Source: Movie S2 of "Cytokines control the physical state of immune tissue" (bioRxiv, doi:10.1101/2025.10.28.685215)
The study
The authors culture primary human B cells, isolated from donor blood, in suspension and stimulate them with multimerised CD40L (6.25 µg/mL), which is already known to make them gather into multicellular aggregates. They combine live imaging with computer models to ask what physical properties these aggregates have and whether immune signals affect them.

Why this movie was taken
It is part of the basic description of the aggregates. Two populations of B cells were labelled with distinct fluorescent dyes and then co-cultured. The single-panel view is greyscale and looks like transmitted light; aggregates appear dark or pale. These shades probably correspond to the two labelled populations, but the available text does not say so or name the dyes. No added cytokine is mentioned for this movie. The printed clock runs from 00:00 to 38:50 (hh:mm), about 5 min per frame over 467 frames; time zero is not stated to be the moment of stimulation. Scale bar 100 µm.

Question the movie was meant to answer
How do aggregates of the two labelled populations behave when cultured together, and how does the arrangement of their cells change, if at all, over time?

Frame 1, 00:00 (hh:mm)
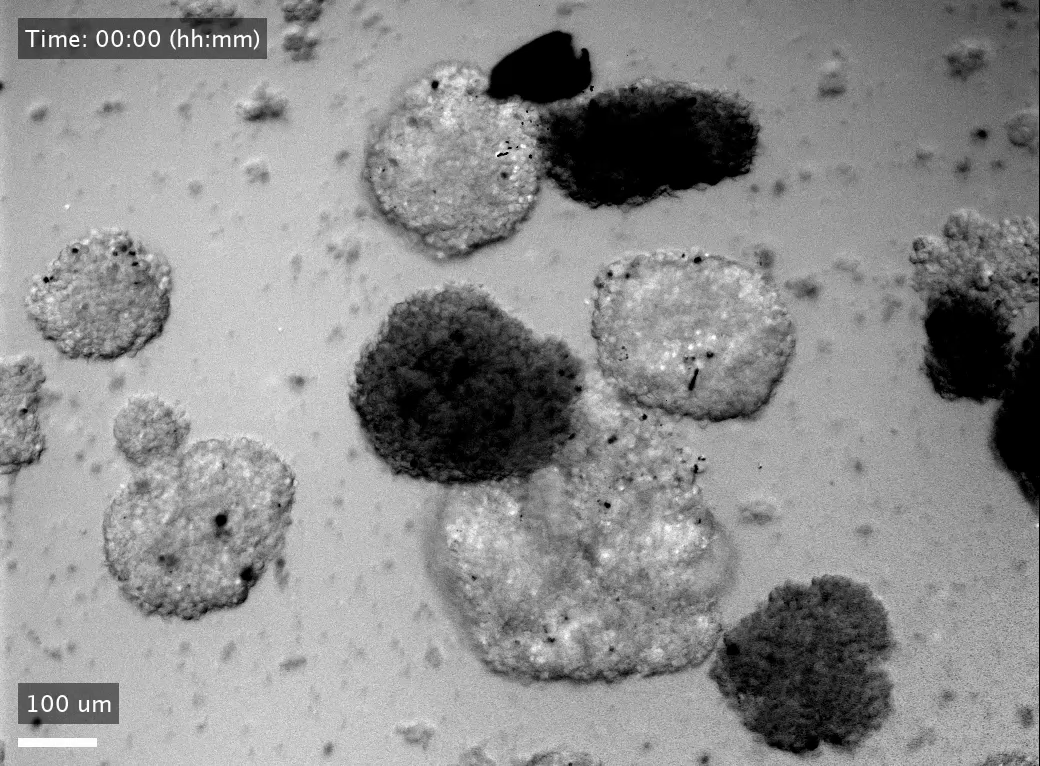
Primary human B cells stimulated with multimerised CD40L have already built multicellular aggregates, most roughly 150–400 µm across, with few single cells left between them. If they are about as deep as they are wide, each probably holds thousands of cells or more. In a companion recording, untreated cells stay dispersed and CD40L-treated cells take about two days to reach such sizes, so this movie probably starts well after stimulation. In other work, CD40 engagement signals through TRAFs and NF-κB (PMC2894856, PMC3148254), activates B cells and strengthens LFA-1–ICAM-1 adhesion, while the cells remain motile. Adhesion plus motility could let an aggregate behave like a viscous liquid that rounds up and fuses, whereas firmly locked cells would keep their shape like a solid. Co-culturing two dyed populations tests this: do touching aggregates merge, and do their cells then exchange neighbours?

At this point the populations are still separate. Each aggregate is almost uniformly pale or dark, probably reflecting dye absorption, though thickness also darkens the densest ones. Several pale and dark aggregates already touch or overlap, yet their borders stay sharp, so little intermixing has occurred. The dark specks in pale aggregates could be stray cells of the other population, dead cells or dye particles. Some pale aggregates are nearly round, but the large central one is lobed, a small one abuts a larger neighbour, and a dark one is notched, suggesting incomplete fusion or rounding.

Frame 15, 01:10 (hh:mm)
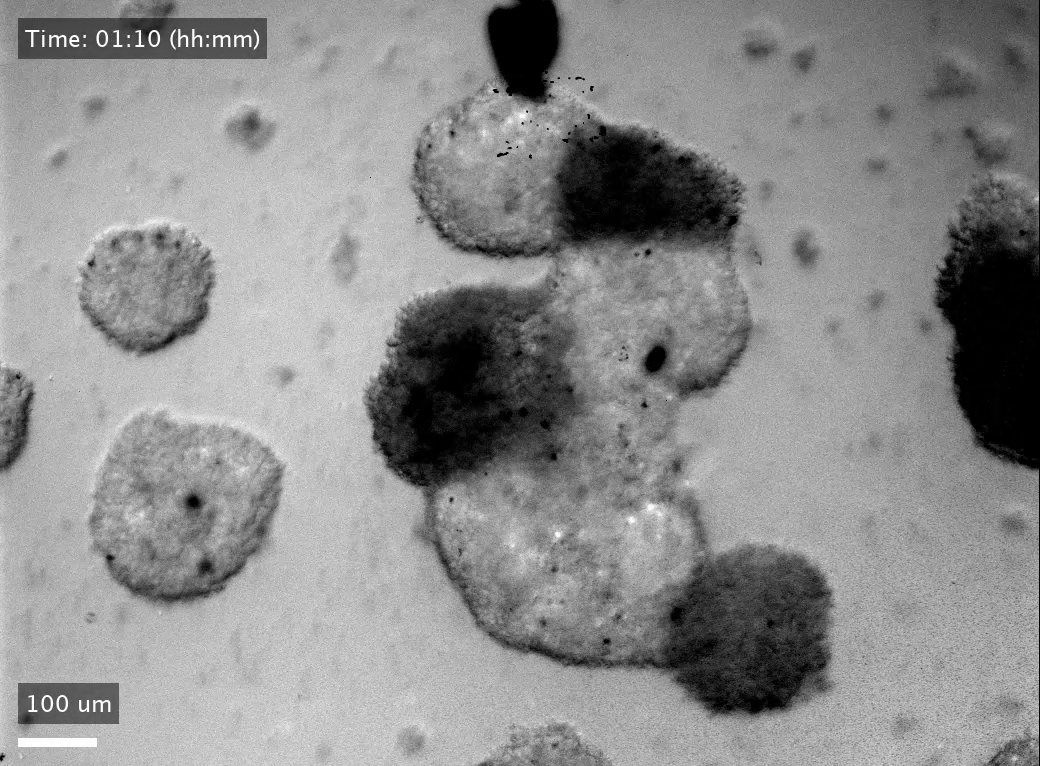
The aggregates are coalescing like viscous droplets, which argues against firmly locked cells. Within 70 minutes the small pale aggregate has been absorbed into its larger neighbour, leaving only a slight corner, and the notched dark aggregate has closed its cleft, rounded up and joined the central pale mass. The upper dark aggregate bonds broadly to the pale one beside it, then meets the pale one below by about 01:00, linking the central aggregates into one chain.

Probably, adhesion favours cell–cell contact over exposed surface, while motile cells slip past neighbours so that junctions widen and outlines smooth.

Fusion is outpacing mixing: the upper pale–dark interface is broad and nearly straight, still distinct. The central dark aggregate's border is more graded, suggesting early cell exchange, although overlap in depth could look the same. The very dark, smooth body at the top pivots without merging, so it may be debris or dye rather than a living aggregate.

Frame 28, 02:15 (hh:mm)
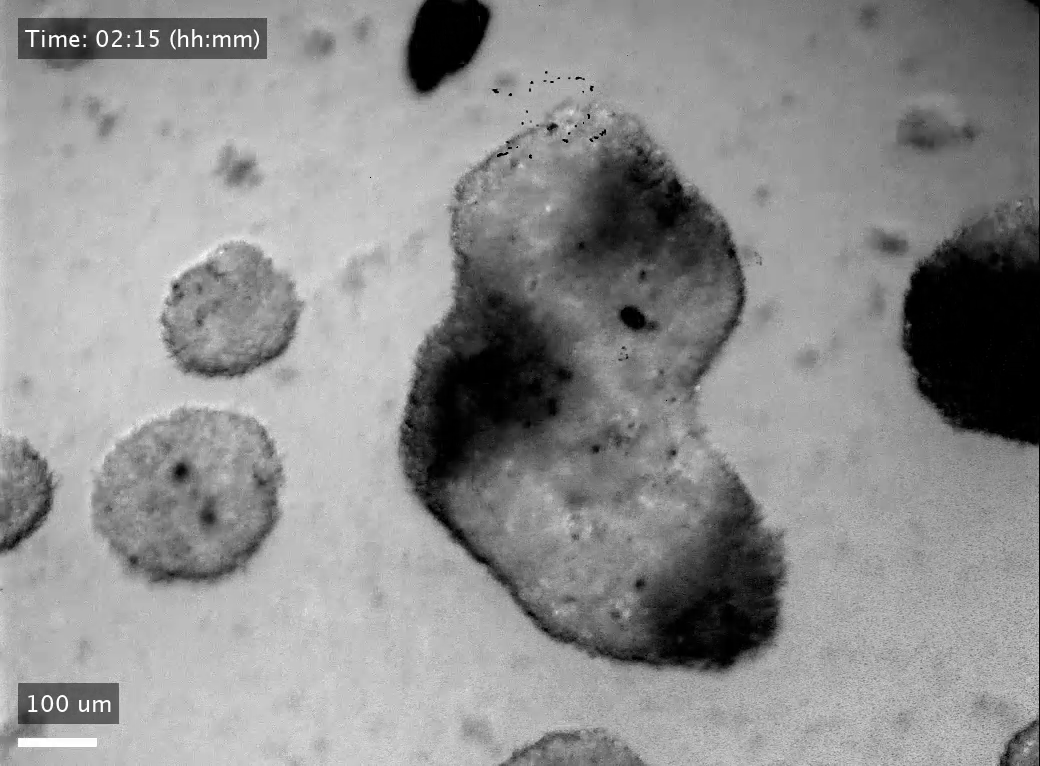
The B cell chain is contracting into one continuous tissue, and its internal borders are now softening as well. The upper pale aggregate touches the central dark one by about 01:20–01:30, and their cleft then fills from its inner end outward, leaving a shallow dip. The lower dark aggregate loses its necked, separate outline and becomes the end of the shared mass. Concave sites fill while protruding ends draw in, as expected if adhesion generates an effective surface tension and cells can rearrange. A concave waist still persists. The lower isolated pale aggregate loses its corner too, so rounding does not require fusion.

The sharp upper pale–dark interface has become a broad gradient, and its dark patch has faded. This probably reflects local cell intermixing, though pale cells sliding over or under dark ones would look similar. Large single-shade domains remain, so fusion still outpaces mixing. A flat dark inclusion tumbles between face-on and edge-on, consistent with moving cells around it. The very dark body at the top detaches, supporting its being non-adhesive debris.

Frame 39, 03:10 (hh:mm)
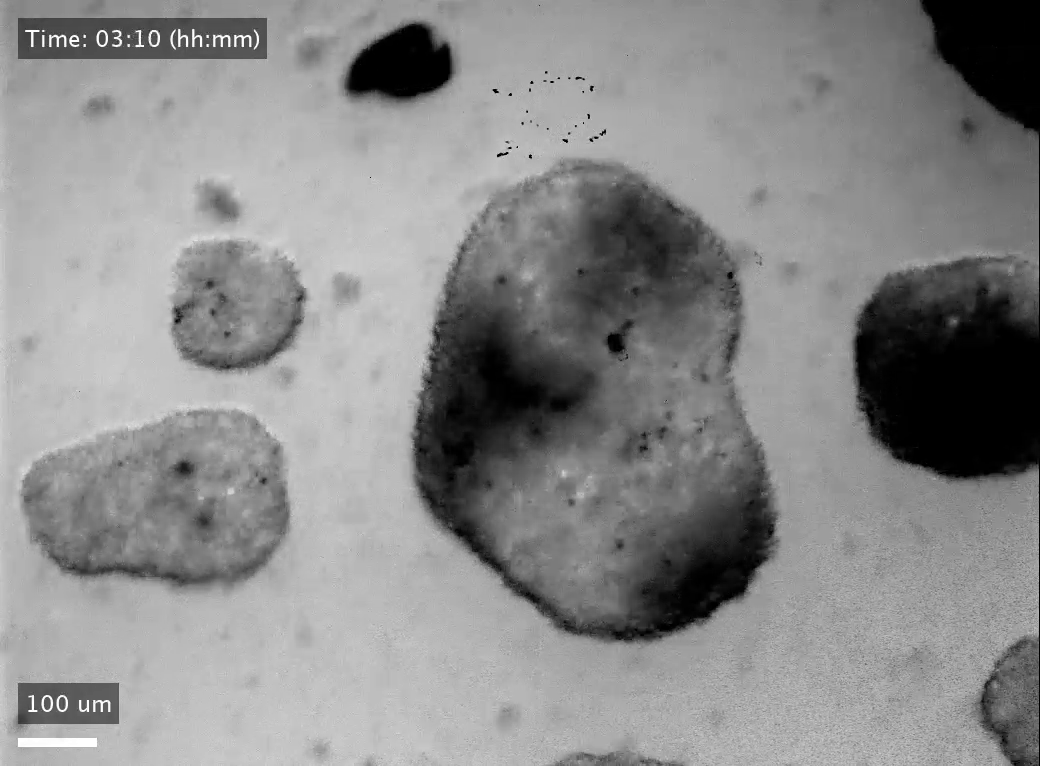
The B cell aggregates are fusing fast and then rounding more slowly, as liquid-like tissues do. A pale aggregate drifts in from the edge and touches the lower isolated one by about 02:35. Their narrow neck widens within minutes, and by 03:10 only a pear-shaped taper remains. Probably, new contacts form quickest at the sharply curved junction, where adhesion gains most, and slow as curvature falls. The original dark inclusions stay at their own end, so fusion needs little bulk mixing.

The central mass shortens from roughly 720 to 600 µm as its upper-left cleft disappears and its waist becomes shallow, indicating cell rearrangement throughout the tissue. Its middle dark domain spreads inward as a curved band and the lower one thins along the rim. Bulk flow could stretch them this way without individual cells dispersing, so these changes alone do not prove intermixing.

The dark aggregate at the right carries a paler cap with an irregular border, suggesting that it also contains both populations, though thinner tissue could look similar.

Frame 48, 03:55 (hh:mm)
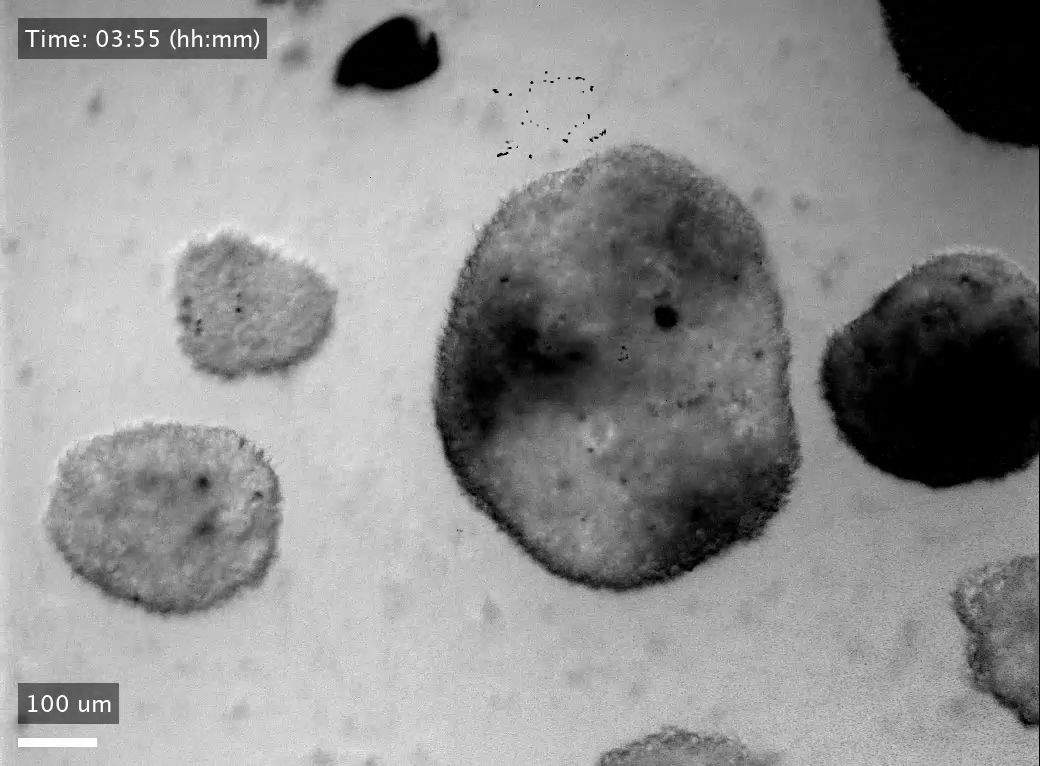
The central B cell mass has erased its last fusion scar: the concave waist flattens steadily and is essentially gone by 03:50, while the mass shortens from about 600 to 560 µm at nearly constant width. The lower pale pear becomes almost round as its inclusions stay at the same end. Both fit surface tension driving cell rearrangement without wholesale mixing.

The small upper pale aggregate grows by capture. One small clump joins by 03:20 and a second by about 03:30; each first makes a pointed corner, which is then largely drawn in within roughly 20–30 minutes. This probably reflects the small distance cells must move, and shows that the aggregate surface remains adhesive.

The dark domains in the central mass turn paler and more mottled, especially the lower one, yet remain recognisable. Cell interspersion is a likely cause, but spreading or thinning would look similar. The two-toned dark aggregate approaches to within about 30 µm, but no contact is visible yet.

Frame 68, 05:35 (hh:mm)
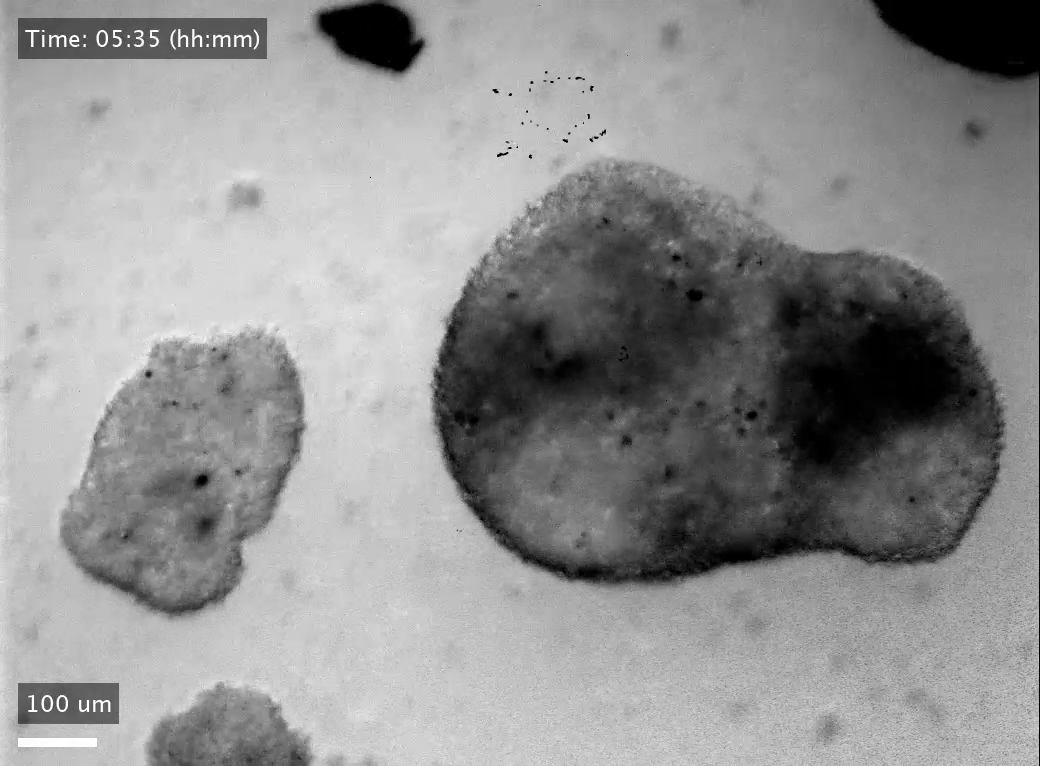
The B cell mass repeats its fusion cycle on a larger scale, so earlier fusion has not used up its adhesiveness or fluidity. By 04:30 the two-toned aggregate touches the central mass and already carries a newly arrived pale aggregate on its lower side. The junction with the central mass widens from roughly 165 to 250 µm by 04:45, then more slowly to about 375 µm, leaving shallow clefts. Slowing as curvature falls again fits a tension-driven viscous tissue.

The new pale–dark borders stay recognisable, although the central one blurs by 05:35, so merging still runs ahead of mixing. The older dark domains fade further into mottled grey, consistent with slow interspersion. The two-toned aggregate lightens within 20 minutes around contact, probably too fast for cell exchange; turning or thinning is likelier.

The two isolated pale aggregates meet by 04:45 and have nearly lost their neck by 05:20. A notch then appears low on their flank, perhaps an unfilled cleft turning into view.

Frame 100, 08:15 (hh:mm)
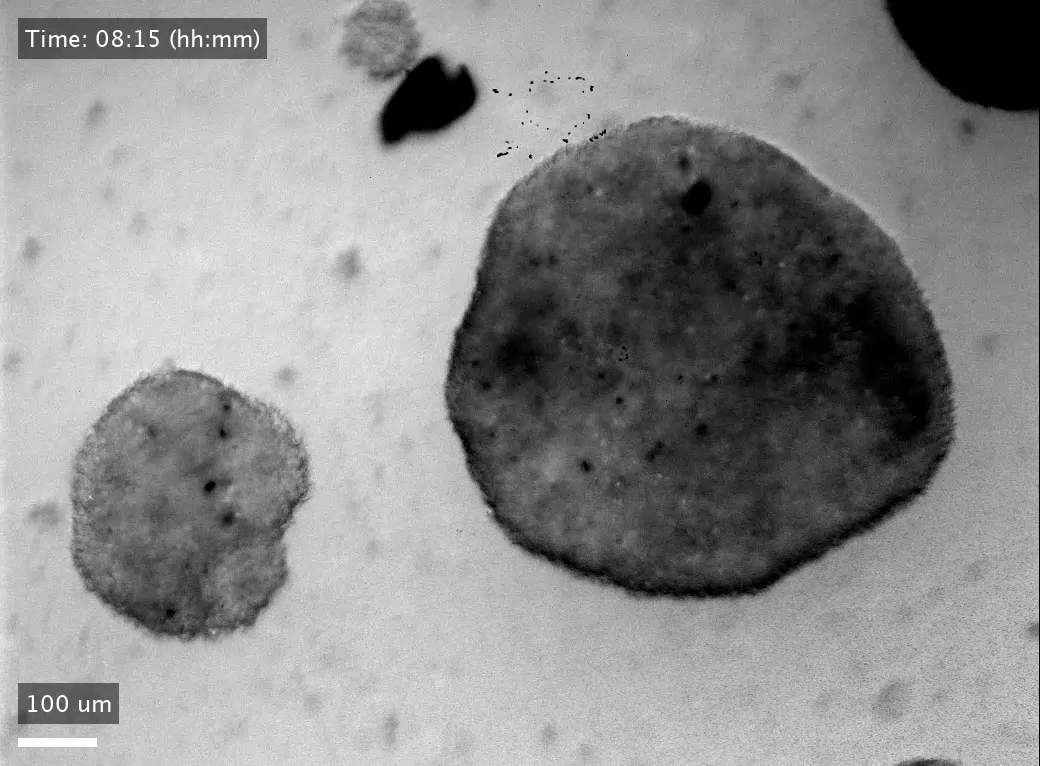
The large B cell mass relaxes toward a single near-disc, the shape that probably exposes least surface. The upper cleft is gone by 06:30 and the lower by about 07:50. Its long axis shortens from about 720 to 640 µm while the other grows from about 530 to 605 µm, so tissue flows inward and sideways. Slight flats remain.

The two shades are now blending. The dark block brought by the last large partner shrinks to a diffuse band along the far rim, and its former border and the pale domains blend into mottled grey. Pale parts darken while the darkest lighten, so the range of shades narrows by roughly 30% although projected area hardly changes. Cell interspersion is the likely cause; flow that stacks pale and dark tissue in depth would look the same.

A darker-grey aggregate touches the isolated pale one from below by 06:15–06:20. Its neck broadens within 25 minutes, leaving a one-sided cleft at 08:15. The flank notch noted at 05:35 had largely closed by 06:00, so this cleft is new.

A pale aggregate stays beside the very dark body for over an hour without fusing, again suggesting debris.

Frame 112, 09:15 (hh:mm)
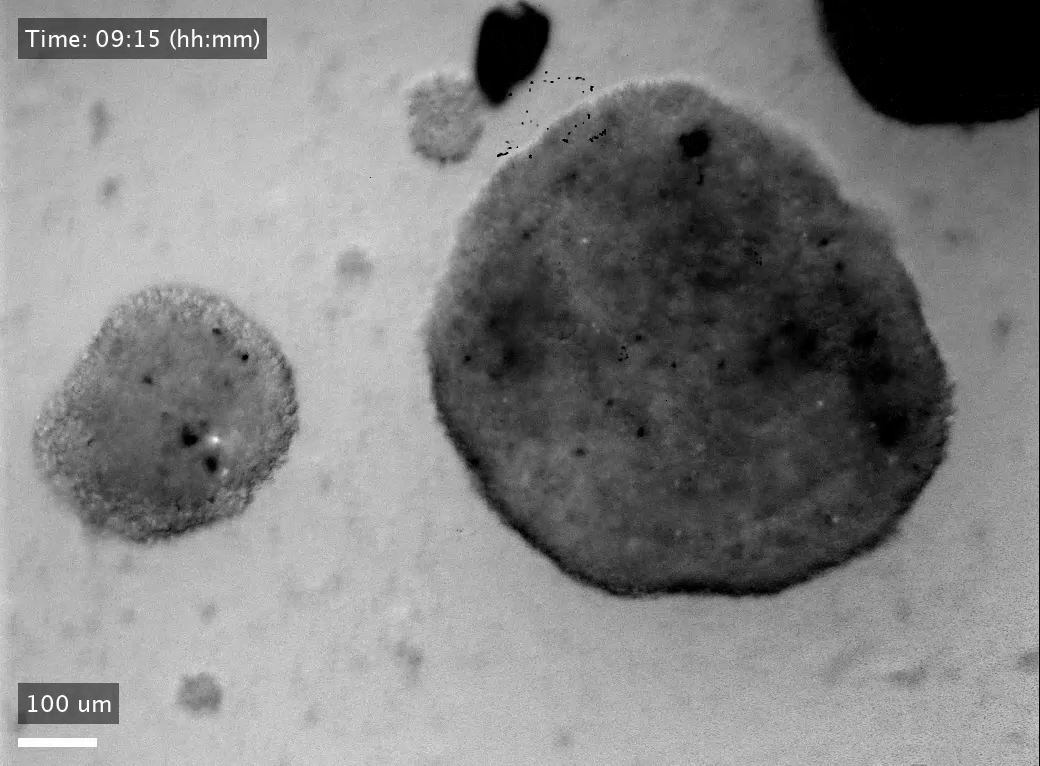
The large B cell mass keeps rearranging, but now spreads in view instead of rounding steadily. It grows from about 640 × 610 to 670 × 655 µm without any visible fusion, while its lower-right flat becomes more curved. From about 08:45 a paler, softer-focused edge appears on its upper flanks, so tissue at another depth is probably turning or flattening into view. The dark band along its far rim breaks into patches, which fits continued interspersion, but thinning could also make it paler. The left dark domain persists, so mixing is incomplete.

The smaller aggregate's cleft is shallow by 08:25 and gone by 08:35. Cells probably fill it, although its inclusions shift enough that turning may hide part of it. A tiny clump reaches its flank by about 08:45 and is no longer distinct by 09:15, probably captured, though it could have slipped out of view. The blunt ovoid outline shows that rounding is unfinished.

The pale aggregate by the very dark body nears the large mass without visible contact.

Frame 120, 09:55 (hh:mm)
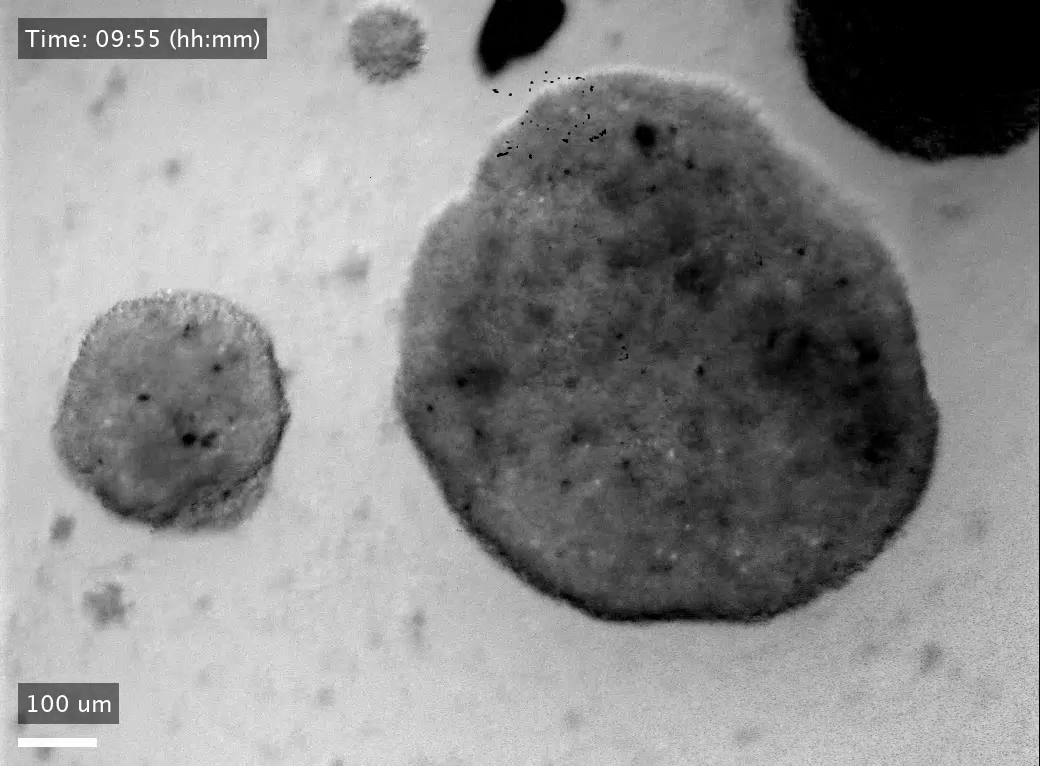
The large B cell mass departs further from a disc although nothing visibly joins it. It grows in view from about 660 × 655 to 690 × 700 µm, and its upper end narrows into a blunt lobe with a shallow shoulder on each side, first evident around 09:50. Surface tension alone should remove such a lobe, so a flattened or uneven body is probably turning; active spreading is also possible. The near-disc at 08:15 may therefore have been partly a viewing angle.

The left dark domain draws into a streak by about 09:35, then shrinks to a small patch as the upper one breaks into clumps. Interspersion fits, but turning could contribute.

The smaller aggregate loses its corner by about 09:40 and narrows from about 330 to 300 µm. A pale flap then emerges below, so turning probably accompanies rounding.

The pale aggregate separates from the very dark body by 09:50, further evidence that this body is non-adhesive. A larger dark body, which has sat at the edge of the field since about 02:40 and whose granular edge suggests cells, now lies closer to the mass, still without contact.

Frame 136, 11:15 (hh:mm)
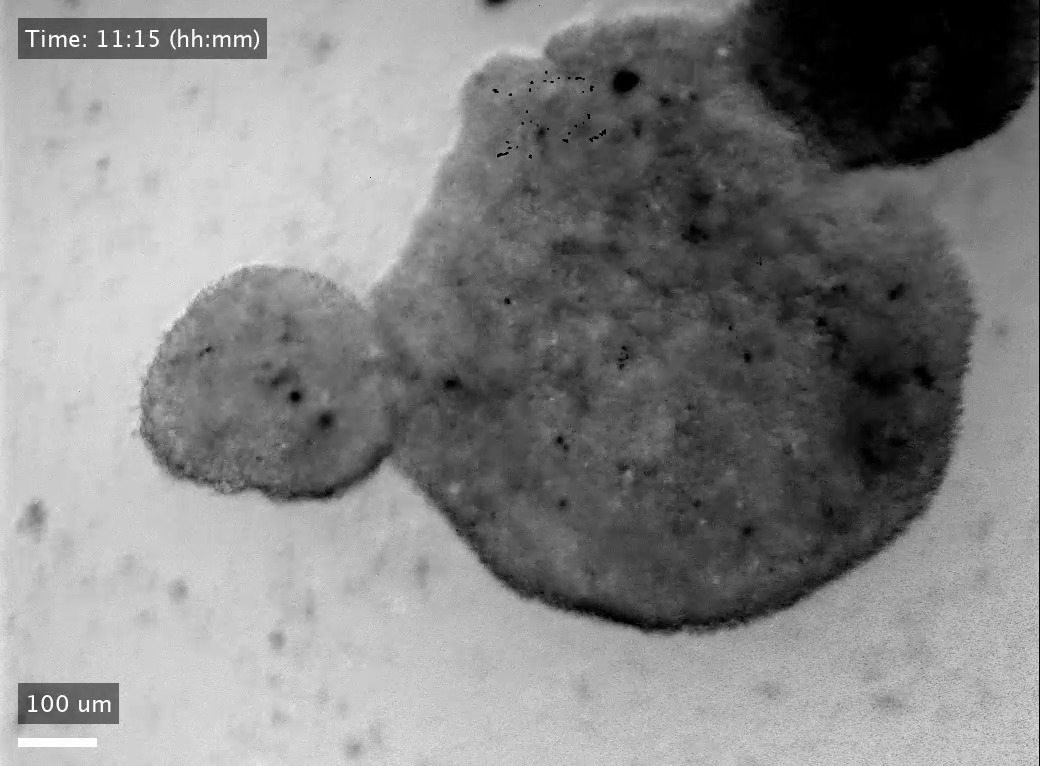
The large B cell mass recruits again on several sides, and its outline becomes less compact as cells join faster than the shape can relax. The smaller aggregate approaches from about 140 µm to 20 µm by 11:00. By 11:15 it has a junction roughly 190 µm across, so adhesion probably zippered the surfaces together within minutes. Its inclusions shift relative to one another, consistent with turning or internal flow.

A pale clump, probably the aggregate that earlier failed to fuse with the very dark body, joins the upper lobe by 10:35 and is largely flattened in by 11:00. The granular dark aggregate settles into the recess beside this lobe; its edge blurs by 11:15, which could be early fusion or only overlap in depth.

Meanwhile, pale shoulders bulge out and a notch on the left flank, seen at 10:10–10:20, closes by 10:35. Turning or tissue at another depth probably exposes these shoulders, though active spreading remains possible. A dark domain on the opposite flank persists, so mixing remains incomplete.

